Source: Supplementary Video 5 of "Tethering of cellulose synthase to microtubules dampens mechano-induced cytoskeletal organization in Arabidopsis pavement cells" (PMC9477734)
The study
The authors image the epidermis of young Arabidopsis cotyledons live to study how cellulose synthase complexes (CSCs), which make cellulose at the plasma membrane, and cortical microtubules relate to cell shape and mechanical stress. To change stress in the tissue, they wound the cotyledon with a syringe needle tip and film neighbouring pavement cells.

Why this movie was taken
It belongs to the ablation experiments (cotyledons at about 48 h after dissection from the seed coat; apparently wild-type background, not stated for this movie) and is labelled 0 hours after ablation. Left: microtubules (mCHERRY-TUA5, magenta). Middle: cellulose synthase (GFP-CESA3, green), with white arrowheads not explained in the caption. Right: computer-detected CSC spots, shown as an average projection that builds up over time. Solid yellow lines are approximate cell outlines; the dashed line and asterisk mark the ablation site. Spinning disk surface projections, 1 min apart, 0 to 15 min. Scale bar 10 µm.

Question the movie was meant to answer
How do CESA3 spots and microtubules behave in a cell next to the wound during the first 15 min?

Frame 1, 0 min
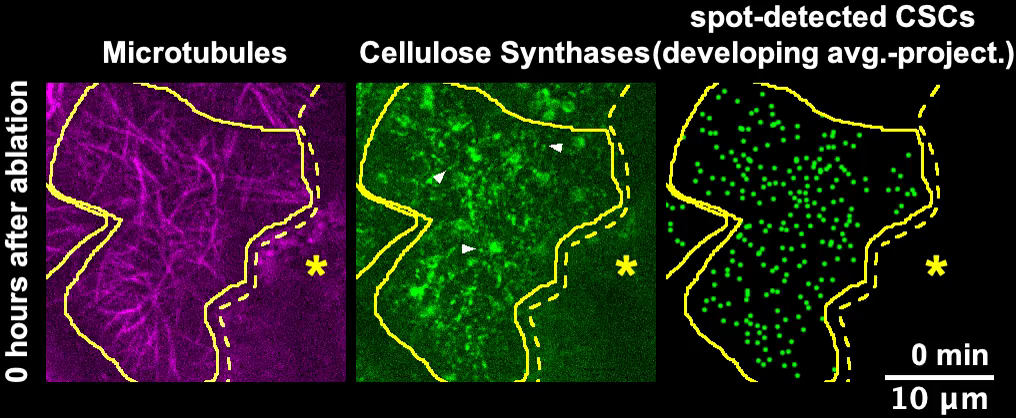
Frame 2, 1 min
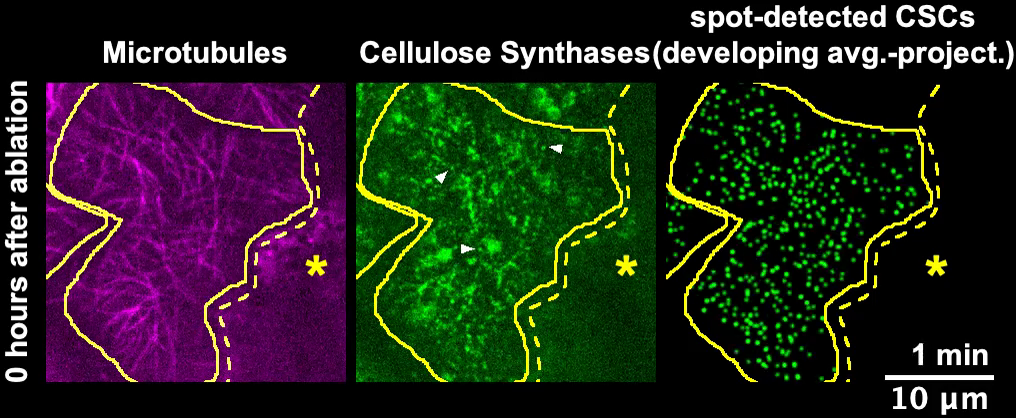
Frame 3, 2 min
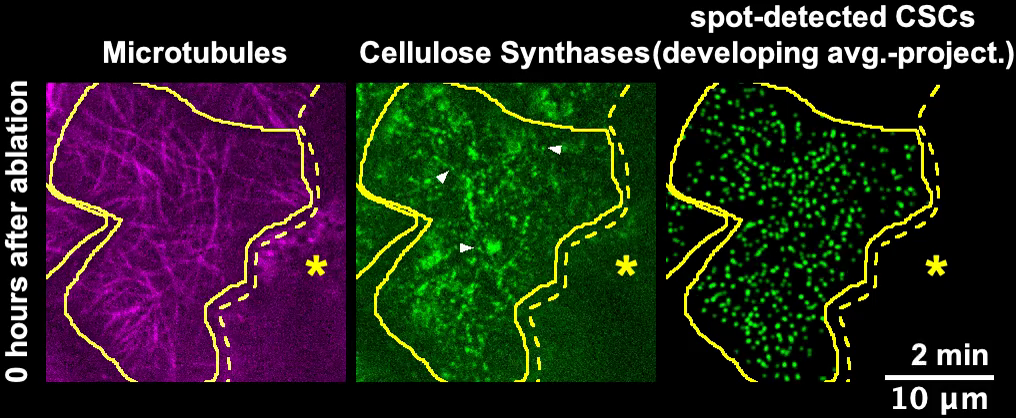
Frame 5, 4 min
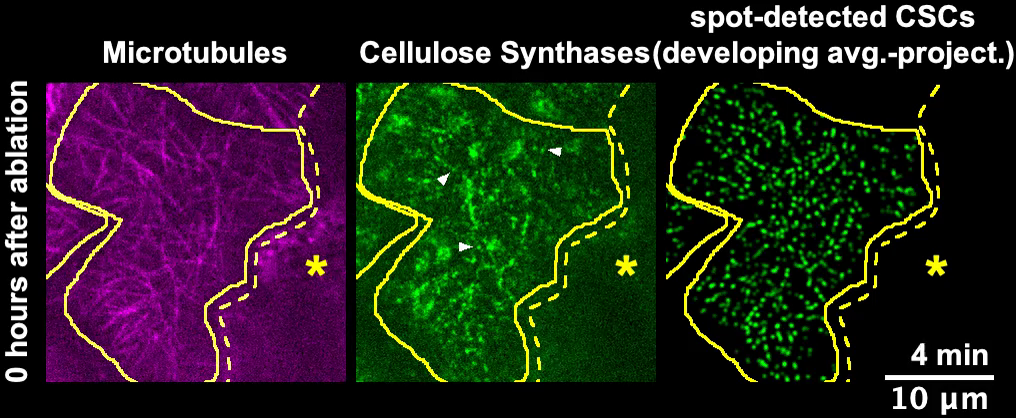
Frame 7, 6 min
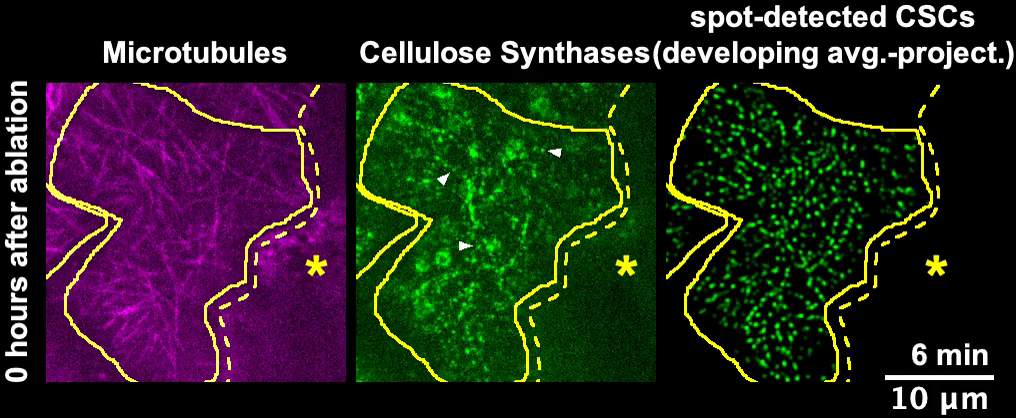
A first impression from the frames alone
Cellulose synthases run down over about 4-5 min and then stand still for 10 min although microtubules remain. Seen: puncta shift measurably in the first minutes, with steps falling from about 0.12 to 0.09 to 0.05 µm per minute, and then hold position to 15 min. The accumulated detections stay dots, doublets and short streaks and do not become long tracks. TUA5 filaments are still present and show no wound-parallel order, so the stall does not follow loss or reorientation of the array. Established: complexes are driven by their own polymerisation and can move without microtubules. Inference: catalysis, substrate, energy or wall tension failed within minutes of the wound. The gradual decline suggests a supply or a stress running down more than a switch. Imaging or mounting effects are not excluded.

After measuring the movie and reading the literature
Cellulose-making complexes stall minutes after wounding
In leaf cells near a fresh wound the moving cellulose-making complexes slow over about five minutes and then stop, as the paper already reports; in the one wounded field filmed, microtubules and bright CESA3 bodies that are probably Golgi also become less mobile.

No film of these cells before wounding, after mock wounding or with a delayed start exists in the material, so the cause of what follows is untested, and all wounded cells measured come from one field.

Cellulose synthase complexes (CSCs) beside the wound do run down and stop. Median steps fall 126, 117, 85, 69, 56 nm/min, then sit at a floor of 50-60 nm. From minute 3 about half of the spots are refound within 150 nm five minutes later, against 12% at the start and 7% by chance. Arrowheads and kymographs agree. Drift, frozen video, bleaching and camera pattern do not explain it. The full stall appears in 3 of 3 outlined cells and the round cell of Video 6 at 0 h, and in 0 of 5 unwounded cells.

This is already the authors' finding: text, video title and Fig. 5d-g. The movie refines 'abruptly' to a ramp of 3-5 min. CSCs were probably already slowed at the first frame: first steps are below those of untreated unwounded cells, and Fig. 1d gives about 225 nm/min at 48 h against about 90 in Fig. 5f.

The first reader's contrast with the microtubules needs narrowing. Filaments remain, but in the same four cells their five-minute survival rises (for example 0.37 to 0.63), and bright CESA3 bodies, probably Golgi, become far more stationary (0.10-0.27 to 0.49-0.67); the unwounded cells show neither. The CSC ramp shows no distance gradient across the field. A failure limited to catalysis or substrate therefore looks less likely than a broader, upstream loss of motility. That is inference.

Several results cut against it. Microtubules are not frozen: one-minute survival is no higher than in unwounded wild type, and five-minute survival keeps climbing beyond the CSC plateau. It rises as strongly at 3 h and 6 h, when CSCs only slow partly (164 to 121 and 178 to 120 nm). So the microtubule change may be separate from the stall, and part of the effect may come from filming or mounting this sample.

The purely mechanical reading also has difficulties in the paper's own figures: compression leaves most foci moving at 15 min despite the Discussion, and one of four wounded cotyledons hardly stalled. Figs 1, 4, 5 and Supplementary Figs 7 and 8 show no minute-scale microtubule or Golgi measurement.

Deciding test: the same cells before wounding, mock-wounded, and with staggered filming starts, scoring CSCs, microtubule ends and Golgi together.

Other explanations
1. Authors' reading, changed wall stress stops CSCs directly (about 20%). For: wound changes tissue stress; movement returns later. Against: other structures slow too; no distance gradient in this field; compression leaves about 85% of foci moving at 1/4 h (Supplementary Fig. 7F) although the Discussion says compression also stops CSCs abruptly. This does not exclude tension loss, which compression need not mimic.
2. Filming or mounting (light dose, oxygen): about 20% as sole cause, about 50% as contributor. For: a decline restarts in each session of this field: CSC steps 164>121 nm at 3 h and 178>120 nm at 6 h; microtubule 5-min survival 0.44>0.64 and 0.50>0.68. This partly meets the first reader's own refutation test. Microtubule contrast falls 20-25% in these sessions and not in unwounded movies, though display scaling may differ. Against: 0 of 5 unwounded cells decline under the nominally same schedule; full stall only at 0 h; CSCs already slow at first frame.
3. Catalysis or substrate failure limited to CESA (about 8%). For: gradual ramp; the microtubule change may be separate. Against: bright CESA3 bodies slow with the CSCs in 4 of 4 cells.
4. Drift, repeated frames, bleaching, static pattern (<2%): checks.

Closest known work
Nearest: PMC9477734 (opened, source): the same stall in the same movie, quantified in 4 cotyledons. Left as new: the 3-5 min ramp, joint slowing of microtubules and bright CESA3 bodies in one field, and the repeated partial decline in each filming session.
PMC2435237 (opened, passages): needle touch on Arabidopsis cotyledon epidermis reorganises actin, ER, peroxisomes and microtubules in 3-5 min; same organ and timescale, but local accumulation and microtubule depolymerisation, not arrest, and no CESA.
PMC10656550 (opened, passages): osmotic stress or inhibitors deplete CSCs from the membrane; Golgi movement needs myosin XI; no wound, and depletion not standstill.
Abstracts only: PMC12187931 (wound calcium waves in roots), PMC6161165 (CSC speed by tracking), PMC4844282 (microtubules persist in plasmolysis).

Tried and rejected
Drift, repeated or codec-frozen frames, bleaching, static pattern. A distance gradient: none in Video 6; small non-monotonic differences in Video 5. 'CSCs stop while microtubules carry on': rejected, they turn over less. My own earlier wording 'microtubules nearly stop': withdrawn, since 1-min survival is not above unwounded wild type. Unmasked Video 6 wound patch discarded. At 6 h the microtubule rise is absent or small in one outlined cell (0.66>0.66; 0.49>0.55 at the stricter threshold). Literature searches for joint arrest: no match.

